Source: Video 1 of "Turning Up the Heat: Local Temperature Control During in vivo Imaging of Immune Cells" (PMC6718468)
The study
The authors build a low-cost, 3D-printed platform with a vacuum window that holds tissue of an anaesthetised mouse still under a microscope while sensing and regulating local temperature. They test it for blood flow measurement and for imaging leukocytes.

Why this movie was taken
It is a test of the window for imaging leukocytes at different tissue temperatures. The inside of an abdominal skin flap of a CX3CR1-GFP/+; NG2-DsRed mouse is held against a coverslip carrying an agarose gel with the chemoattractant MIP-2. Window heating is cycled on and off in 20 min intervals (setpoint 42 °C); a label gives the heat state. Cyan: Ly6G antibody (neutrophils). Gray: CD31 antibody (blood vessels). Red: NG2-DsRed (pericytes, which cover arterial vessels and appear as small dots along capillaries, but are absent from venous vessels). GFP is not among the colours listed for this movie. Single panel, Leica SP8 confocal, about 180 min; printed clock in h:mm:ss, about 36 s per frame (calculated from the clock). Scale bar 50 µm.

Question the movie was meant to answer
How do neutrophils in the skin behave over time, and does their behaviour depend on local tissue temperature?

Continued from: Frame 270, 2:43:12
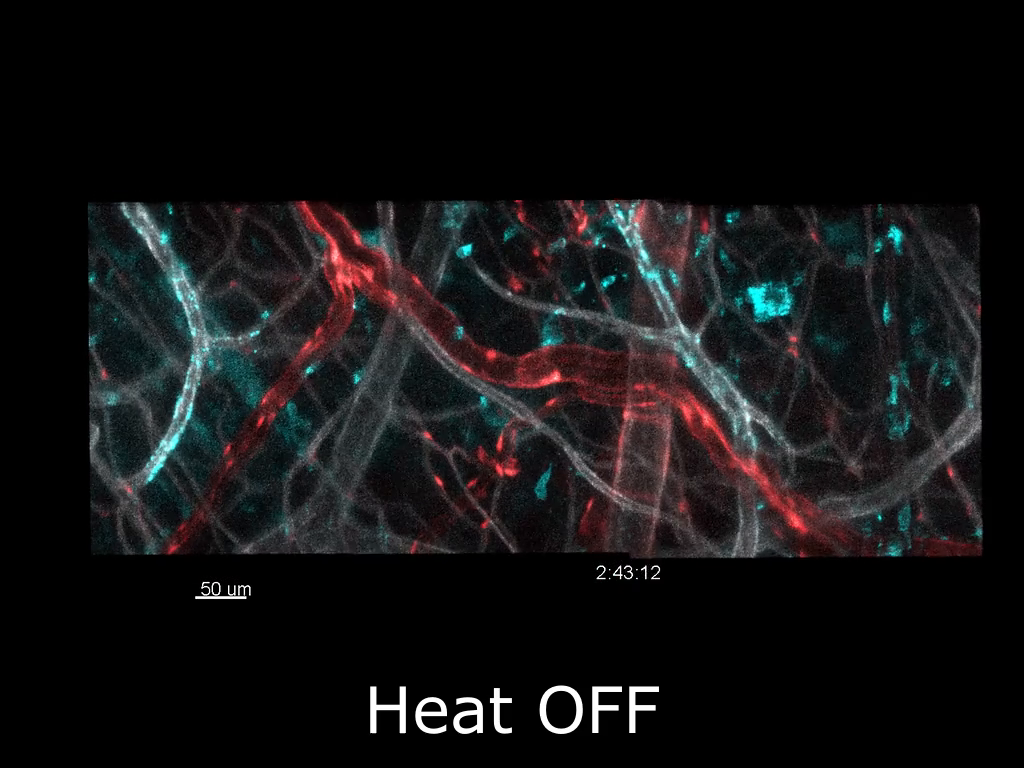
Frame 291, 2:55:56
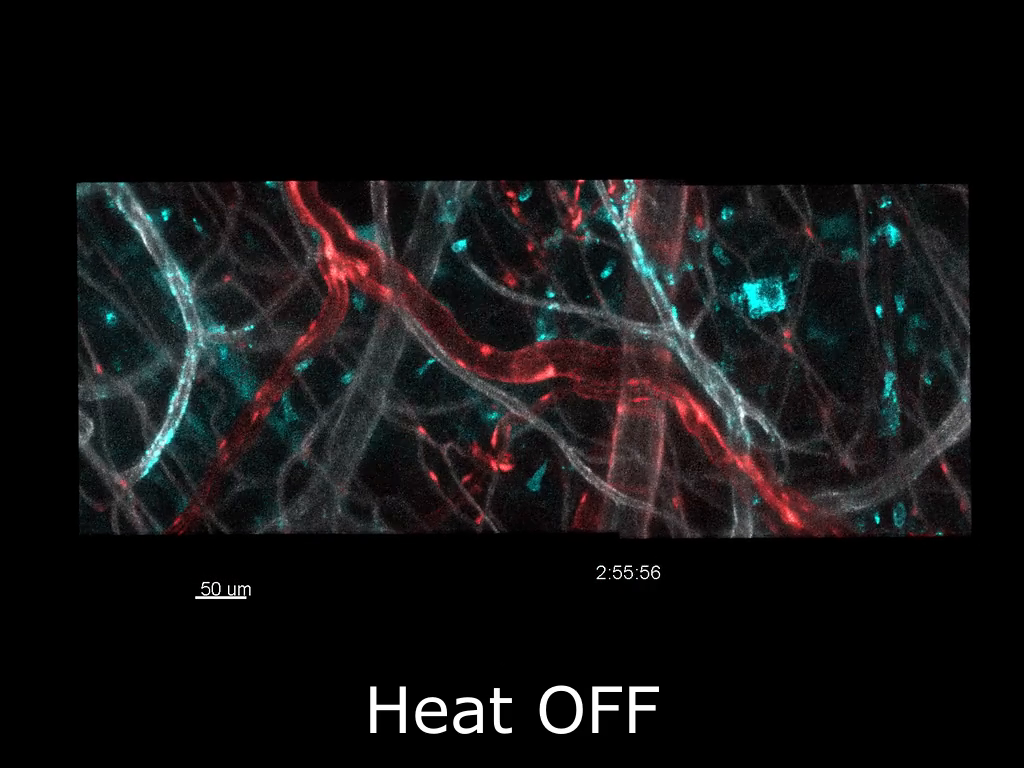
Neutrophil motility falls as the window cools, but a few cells still move, and one passes right across the central arteriole. The cell that had reached the NG2-positive wall from above elongates at about 2:44, slides over or under the arteriole in 3–4 min, and then lies along the accompanying NG2-negative vessel until about 2:52, hardly advancing. From 2:53 it pulls away into the tissue on the other side and is elongated and clear of the vessel at the end. Its stop at the arteriole was therefore brief rather than stable retention. Projection cannot say whether it touched either vessel, so this is not evidence that it left the bloodstream here.

Beyond the cluster, the cell that had stretched along its vessel rounds up by about 2:50 and makes no net progress. Just beside it, another Ly6G-positive shape creeps along a neighbouring thin vessel and shifts 20–25 µm between about 2:51:30 and 2:53:30, near 10 µm/min, about 13 min after heat-off. The neutrophil below the arteriole that had followed the accompanying vessel creeps at about 1 µm/min and settles beside a pericyte-rich loop. Across the field, brisk movement above 5 µm/min becomes much rarer after the first several minutes of this off-period, as expected if cooling slows actin turnover, yet these runs show that cool cells can still move.

The pericyte-side cell keeps its elongated shape without advancing, and the compact cell beside the left arteriole branch holds position. The cluster keeps its size, so there is still no sign of an amplifying swarm. The arteriole keeps its calibre. Continued sliding accounts for Ly6G signal gained or lost at the margins.

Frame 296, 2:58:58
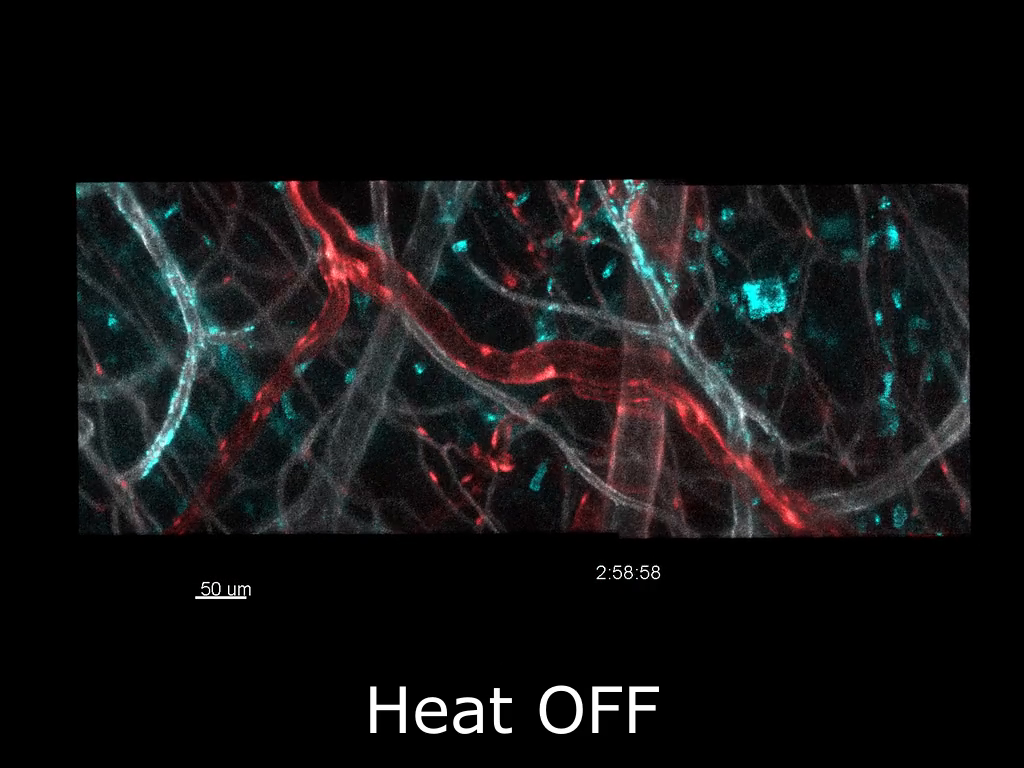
Neutrophil motility is low at the end of this unheated period, 16–19 min after heat-off. The clearest shape change is in the cell that had just crossed the central arteriole: it is elongated until about 2:57, then contracts into a compact body beyond the accompanying vessel with only about 10 µm of net movement. The neutrophil that had crawled along that vessel stays beside the pericyte-rich loop, now essentially stationary. The pericyte-side cell becomes blunter but stays anchored, and the compact cell beside the left arteriole branch barely shifts. Lost polarity and few moving cells fit cooling-reduced actin turnover, though the runs a few minutes earlier in cool tissue mean individual pausing also contributes.

The tissue barely slides now, so temperature has probably nearly settled, and drift hides less motion. The cluster and presumed emigrants keep their places, and the arteriole its calibre.

Across the movie, brisk crawling becomes more common during each heating period and rarer late in the following unheated one. Because it falls again in this last unheated period despite the longest MIP-2 exposure, time alone does not explain the pattern. This is still one field, with large differences between cells.

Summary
In this exposed skin, neutrophils adhere to NG2-negative venules and crawl through the tissue by actin-driven movement, probably drawn by MIP-2 through CXCR2. At 0:00, Ly6G signal mainly lines the venules. One cell crawled about 50 µm before heating, at 6–7 µm/min, then paused. Early in the first heating period further cells joined it one after another beside the right-hand venule's junction (0:22–0:31), and by about 0:36–0:40 they had formed a cluster about 40 µm wide. Movement continued just after heat-off (0:46), then largely stalled by about 0:54. Later cycles partly repeated this: cells sped up several minutes into heating (1:07–1:10, 1:46–1:51, 1:54–2:01, 2:34–2:39) and often slowed late in unheated periods, with exceptions. Presumed emigrants appeared outside the upper right-hand venule from about 1:13 and around the left-hand venule from about 1:46, where Ly6G signal stretched from the wall into the tissue, although wall crossing was never resolved. The cluster persisted without later growth, and the arteriole kept its calibre throughout.

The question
Largely answered for this field. Neutrophils line venules, probably emigrate, crawl in a stop-and-go way and cluster, and their brisk movement rises and falls with the heater. Among all tracked Ly6G spots, static ones included, the share moving faster than 5 µm/min was about 5–7% at 12–20 min into heating, against about 1.5–2.5% at 12–20 min after heat-off; static NG2 spots stayed below 0.5%. Each of the four heating periods ended with more fast movement than the unheated periods before and after it. That reversal, including the drop at the end despite the longest MIP-2 exposure, argues that time alone is not the cause. The response lags the switch: the tissue slides with a time constant of about 3–5 min, which may track its warming and cooling, and movement stays high for several minutes after heat-off. It fits neutrophil-like HL-60 cells, which crawl faster from 30 to 42 °C in culture [PMC9054779]. Cool tissue does not stop every cell: one crawled about 150 µm at 8 µm/min through the unheated period from 2:04 to 2:19 and beyond, others moved at 2:51–2:56, and the pericyte-side cell stayed put through several heating periods. The label gives heater state, not tissue temperature, and this is one mouse and one field; repeats with measured temperature are needed.

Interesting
First, the cluster is seeded by a few cells arriving at one spot and keeps its size for over two hours while nearby neutrophils pass or leave. It could be a swarm that stopped itself, or a dying aggregate held by macrophages. In zebrafish wounds, clustering neutrophils make LTB4 after contact with necrotic tissue [PMC7372224]; whether that happened here is unknown. The unshown CX3CR1-GFP channel, a death dye and LTB4-receptor blockade could separate these.

Second, one neutrophil settles near capillary pericytes by about 0:54 and remains to 2:58, repeatedly changing shape. Local adhesion or retention cues may override chemoattraction and warmth. I am fairly confident it stayed, but not that pericytes hold it. Integrin or ICAM-1 blockade and pericyte ablation would test this.

Third, neutrophils that reach an NG2-positive arteriole behave differently from one another. One parks at the left branch from about 1:57 to the end, one reaches the same branch at about 2:02, creeps along it and runs on, and one reaches the central arteriole at about 2:39 and then passes across it into the tissue beyond by 2:56. In inflamed mouse skin, arteriolar pericytes attract neutrophils through MIF and ICAM-1 and form paths for their migration [PMC6530229], which could explain parking and crawling, but projection can mimic contact. Three-dimensional distances compared with randomised positions, plus MIF or ICAM-1 blockade, would help.

